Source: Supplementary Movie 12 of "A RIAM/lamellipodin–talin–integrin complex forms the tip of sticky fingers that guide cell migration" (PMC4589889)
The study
The authors image living cultured cells to ask where the adaptor proteins RIAM and lamellipodin, the integrin-binding protein talin, and integrins are found together, and what this association does at the cell edge.

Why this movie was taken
It compares four conditions in NIH-3T3 mouse fibroblasts plated on fibrinogen for 2 h. Labels are printed in the panels. Bottom right, CT: control shRNA. Bottom left, KD: RIAM shRNA. Top right, KD+RIAM(wt): knockdown plus BFP-tagged normal RIAM. Top left, KD+RIAM(4E): knockdown plus BFP-tagged RIAM with four point mutations that impair talin binding. Cells without added RIAM were given BFP alone. The greyscale signal appears to be the membrane marker mCherry-K-Ras-CAAX, used to follow the cell outline; each panel shows part of a cell. Spinning disk confocal, one frame every 5 s, stated as 3 min in total (this file has 32 frames); no printed clock. Scale bar 5 µm.

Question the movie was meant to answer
How does the cell edge behave over time in each condition, and does it differ between them?

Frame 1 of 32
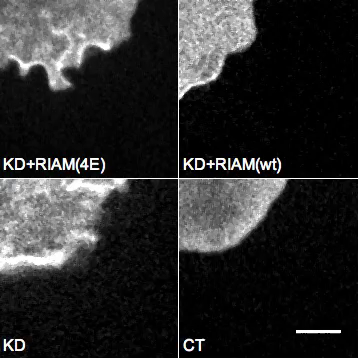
These fibroblasts are spreading on fibrinogen, and the movie probes how well the cell edge is anchored as it pushes out. In lamellipodia generally, branched actin assembly pushes the membrane forward while the network flows rearward. Integrins, chiefly αv types on fibrinogen, hold the sheet down once talin activates them and couples them to actin. RIAM binds active Rap1 and can bring talin to integrins at the membrane. The knockdown removes RIAM, and the 4E mutant tests whether talin binding is the function that matters.

The four edges already differ. The control cell has a smooth, convex front with nearly even K-Ras-CAAX signal, as expected of a flat, attached sheet. The knockdown cell carries thick, intense bands at its margin; since the marker reports membrane amount, these are probably folded or lifted membrane, or ruffles. The 4E cell has a scalloped margin, with concave arcs between narrow projections and bright creases running inward, suggesting patchy retraction or poor attachment. The wild-type rescue is flatter and more even, though it has an indentation and a thin bright rim along part of its edge.

One frame cannot distinguish protrusion from retraction, and each condition is represented by part of one cell.

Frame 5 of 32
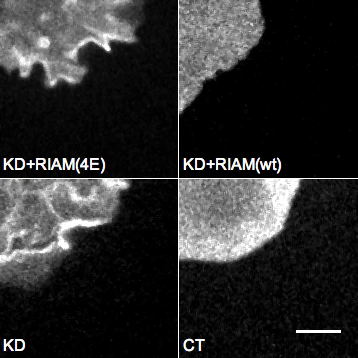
The two RIAM-containing cells, control and wild-type rescue, advance as continuous sheets, while the other two protrude unevenly. In about 20 s the control front moves out roughly 1 µm along its lower margin and up to 2.5 µm on its outer flank, losing no ground anywhere and staying smooth apart from a slight corner. Its brighter peripheral band widens with it, perhaps new lamellipodium, although display scaling could contribute. The rescued cell gains 1–1.5 µm and its bright rim vanishes within 10 s as flat membrane moves past it, so that rim was a transient fold.

The knockdown cell protrudes and retracts side by side. A faint sheet pushes 1–2 µm beyond its bright band while the band thins to a line and drifts about 1 µm inward, so the band looks like a fold carried rearward behind fresh membrane. The margin beside it collapses by up to 2.4 µm into a bay, and the cell loses more area here than it gains.

The 4E cell extends a lobe sideways, but its bays persist, its outer flank starts to fray between bright streaks, and net advance is patchy. Actin-driven protrusion thus seems intact without RIAM–talin binding; poor anchorage is the likely defect, though adhesion is not imaged here.

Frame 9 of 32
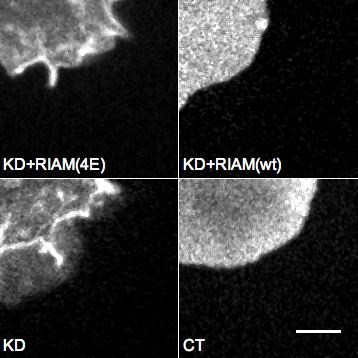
The two RIAM-containing cells keep what they gain, while the other two keep exchanging protrusion for retraction. The control front advances about 2 µm on its faster side within 20 s and stays smooth. The wild-type rescue gains only about 0.5 µm at its outer side, but fills most of its ragged indentation, so its edge is evening out.

The knockdown cell's faint sheet spreads another 2 µm and wraps into the neighbouring bay. Meanwhile the adjacent lobe narrows and collapses into a bright ridge 2–3 µm back, and a faint new sheet then appears beyond it. The older ridge keeps drifting rearward at roughly 50 nm per second, as membrane carried by retrograde actin flow or myosin pulling would, even while the sheet ahead of it advances.

In the 4E cell one bay closes as a lobe folds into a bright patch and a fresh edge forms, but the upper flank retreats 2–3 µm into a taut arc. The spikes left behind are probably retraction fibres at surviving attachments. Protrusion works here; holding it down apparently does not.

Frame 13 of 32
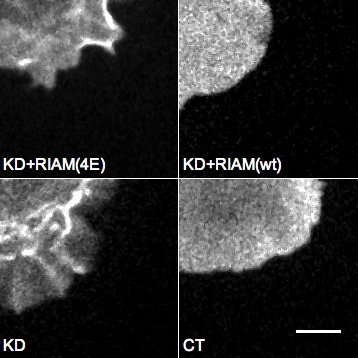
Protrusions in the knockdown and 4E cells keep turning over, while the two RIAM-containing cells mostly bank their gains. The control front advances 1–1.5 µm on its faster side but is now shallowly notched, so normal edges also vary locally. The wild-type rescue rounds outward by 0.5–1 µm, shedding a small bright fold at its rim within 5 s.

The knockdown cell's faint sheet still extends nearly 2 µm on its outer side. Behind it, the tip of the old ridge withdraws 3–4 µm inward and a loop of folded membrane forms and breaks up. This suits ruffles swept rearward by actin flow, although shortening would look similar. Radial thickenings now divide the sheet into lobes, and a bright fold appears at its rim, perhaps where it is lifting.

In the 4E cell, membrane spreads around one persistent spike, so that probable attachment can support renewed protrusion. The neighbouring lobe retracts about 2 µm into a thick concave arc, suggesting that attachment is sparse rather than absent.

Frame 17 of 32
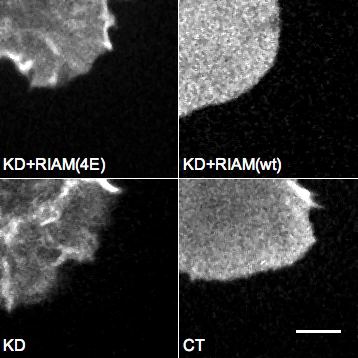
Retraction now appears in the control too, so normal RIAM levels limit edge collapse rather than abolish it. Within 5 s the control's leading corner raises an intense membrane fold just behind its rim; the flank outside then draws in by up to about 3 µm, leaving a thin spike and a shallow concave edge, probably because local adhesion failed under actomyosin tension. Its lower margin still advances 1–1.4 µm and its notch fills, so the cell as a whole goes on growing. The wild-type rescue makes its largest advance so far, 1–1.5 µm, and erases its indentation without folding or losing ground.

The 4E cell refills its concave arc progressively over about 20 s, but its opposite flank buckles into a thick arc and the neighbouring spiked edge withdraws by about 1.5 µm. In the knockdown cell, sheets merge across a bay while radial folds sharpen, then blunt, and a lower lobe pulls back. Both keep protruding, but ground won in one place is lost in another.

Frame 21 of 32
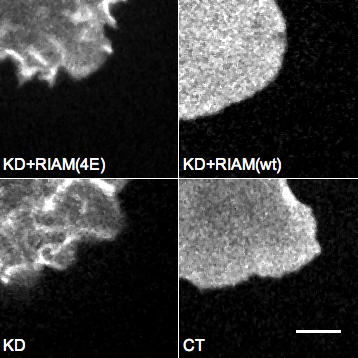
The control's retraction partly reverses, which suggests that much of this flank kept, or quickly regained, a substrate grip. Membrane fills the space beneath its spike, which disappears within 10–15 s, and the flank rounds out again. The intense fold remains farther up, where the edge draws in by another 1–1.5 µm. The lower margin gains around 1 µm, less at a new notch. The wild-type rescue, fold-free over the previous interval, now splits and folds along its upper flank, but smooths within about 15 s and ends roughly 1 µm farther out.

The knockdown cell's outer sheet advances nearly 2 µm while its lower lobe withdraws 2–2.5 µm, crumpling into bright loops from which faint new sheets emerge; overall it loses about twice the area it gains. In the 4E cell, the buckled arc breaks up and moves inward as fresh membrane spreads beyond it, fitting retrograde transport of a ruffle. Its lower margin splits into spikes beside a rounded lobe. Both the control and the 4E cell thus restart protrusion where an edge has failed, so the ability to recover does not by itself separate them.

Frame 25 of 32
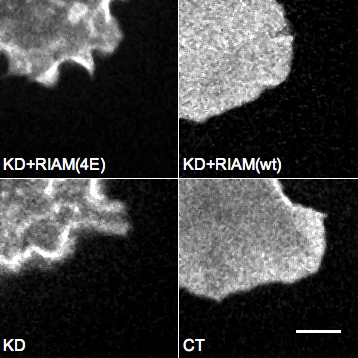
Protrusion and retraction now run side by side in the same cells, so the conditions differ in how much of the edge fails at once. The 4E cell's rounded lobe brightens and folds at its rim within 5 s, then draws back 1.5–2 µm into an arc between two spikes, as tension between sparse attachments would produce. Its outer flank meanwhile fills between spikes and bulges almost 2 µm outward.

In the knockdown cell, the crumpled loops merge into one continuous ridge with faint membrane spreading beyond it. The outer sheet's upper flank withdraws about 2 µm behind a bright fold, leaving a blunt projection whose tip still advances slightly.

The control gains 1–1.5 µm along most of its front, while the folded upper flank retreats another 1 µm. The wild-type rescue advances nearly 1 µm but opens a narrow cleft that persists for at least 15 s. That cleft, beside the refilling 4E flank, shows that local failure and local recovery occur with or without RIAM–talin binding; limiting the extent of collapse is the better candidate for what the binding does.

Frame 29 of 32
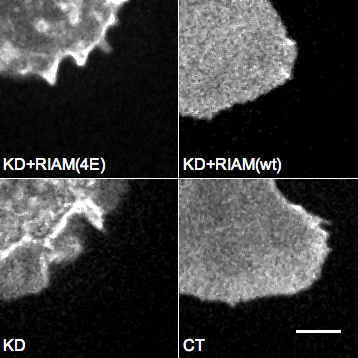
The knockdown cell now shows assembly and rearward movement together: new sheet pushes about 3 µm past the bright ridge within 20 s while the ridge moves inward by 1–2 µm. Movement in opposite directions fits actin still polymerising at the edge while poorly anchored older membrane is pulled back. A radial fold divides the new sheet into lobes. The blunt projection brightens along both margins, which converge as its tip withdraws about 3 µm; a faint sheet then emerges along its upper flank.

The 4E cell's refilled outer flank draws back 1.5–2 µm into a thick rim with small spikes, so that recovery was short-lived, though a bay on the opposite side fills. One spike beside the bay also shortens, while its neighbour holds, again suggesting sparse attachments of unequal strength.

The control loses up to 0.7 µm along its folded upper flank but gains 0.5–1.4 µm elsewhere. The wild-type rescue stops gaining for the first time: it closes its cleft through a brief fold and advances about 0.5 µm at its tip, but its upper flank slips back by up to 0.9 µm and its lower margin by less, so it loses more area than it wins. It does so as a smooth margin with only small bright spots, unlike the crumpling edges of the other two cells.

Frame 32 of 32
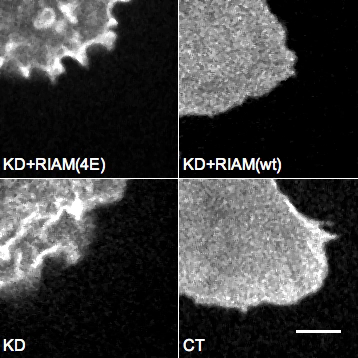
Edge withdrawal is local in the control, while the 4E and knockdown margins are reworked along most of their length. Over these 15 s the control's folded upper flank draws in by up to 0.7 µm toward its corner, and the corner sharpens into a spike reaching about 1 µm outward, so the spike is not purely retraction. Its lower margin still gains about 1 µm.

The 4E cell changes little overall: its scallops shift by no more than about 0.7 µm between spikes that largely hold, as tension between sparse attachments would allow, while one outer spike broadens outward by about 1 µm. A membrane ring inside the cell, about 5 µm from the edge, enlarges to roughly 2 µm across. It may be a macropinosome or a circular ruffle on the upper surface, or a vesicle moving into focus.

In the knockdown cell, the remnant of the blunt projection withdraws another 3 µm or so while faint membrane spreads beneath it; the lower sheet folds into a new ridge.

The wild-type rescue draws back up to 1 µm more along its upper flank, still without crumpling.

Overall, the edges fit RIAM–talin binding stabilising protrusions more than driving them, but one cell per condition and no adhesion or actin label leave that provisional.

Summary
Fibroblasts spread by polymerising actin against the membrane while adhesions resist rearward flow and contraction. RIAM can deliver talin to integrins, so it should help secure new protrusions. By the frame count, the movie covers about 155 s. The control advanced smoothly for 40 s, then from about 65 s folded and retracted along its upper flank. By the end it had gained 6–7 µm at its lower margin, although that flank was a concave arc. The wild-type rescue filled its indentation by 80 s and gained 3–5 µm, with a brief cleft near 120 s and slight retraction after that. The knockdown cell extended faint sheets up to 3 µm in 20 s, but lobes collapsed and bright membrane ridges moved inward at about 50 nm per second. The 4E cell alternated between filling and scalloping, ending with about 2 µm lost on its outer flank. The visible cell area grew by about 130 µm² in the control and 70 µm² in the rescue, but hardly changed in the knockdown cell and fell by about 9 µm² in the 4E cell. Protrusion persisted in all four cells, so poor anchorage is the likely defect in two, though adhesion was not imaged.

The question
The movie answers this partly. Edge behaviour differs clearly between these four cells. The control and wild-type rescue keep mostly flat, continuous margins and make net advances (frames 1, 9 and 17), whereas the knockdown and 4E margins protrude, fold and retract repeatedly (frames 9, 17, 25 and 32). Adding up the changes between the noted frames, the knockdown cell won about as much area as the rescue (roughly 85 and 82 µm²) but lost all of it again, against 13 µm² lost in the rescue. The 4E cell won about 48 and lost 58 µm². The knockdown defect here is therefore in keeping ground rather than in pushing out; the 4E cell also gained less, though each panel shows a different length of edge. The rescue by normal RIAM but not 4E fits a need for talin binding. The difference is one of degree: the control retracts at frames 17–32 and the rescue clefts at frame 25 and withdraws at frames 29–32. One partial cell per condition cannot show how general this is, and equal expression of the two RIAM forms, adhesion and actin flow are not shown.

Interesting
First, the 4E and knockdown edges look different. The 4E cell forms spikes and scallops, while the knockdown cell forms broad faint sheets that advance to about frame 14, collapse by frame 24 and advance again. Two successive ridges travel inward behind them at 40–70 nm per second whether the sheet ahead is growing or shrinking. In other cells, talin depletion raises lamellipodial actin flow from about 18 to 50 nm per second (PMC10733299), so the ridges may ride on a poorly clutched network. Confidence is low, because a membrane ridge is not an actin marker and the control offers no matching ridge. The mutant may retain other RIAM functions, such as Ena/VASP binding. Actin speckle imaging in many cells at matched expression would test this.

Second, the 4E spikes at frame 32 sit about 3–4 µm apart and several hold while membrane between them retracts. The tip of the lowest spike stays within about 0.5 µm of one spot from frame 17 to the end. They may mark surviving adhesions, with moderate confidence, but the spacing could be chance. Labelled paxillin or active integrin, plus myosin inhibition, would test whether tension between adhesions shapes the arcs.

Third, a membrane ring appears inside the 4E cell as a patch at frame 28 and enlarges to about 2 µm across by frames 31–32; a smaller ring is present at frames 3–7. The late ring arises about 5 µm behind the edge rather than from a fold seen moving inward. It may be a macropinosome or a circular ruffle on the upper surface, or a vesicle entering the focal plane, so confidence is low. Fluorescent dextran uptake with z-stacks would show whether unstable edges increase macropinocytosis.

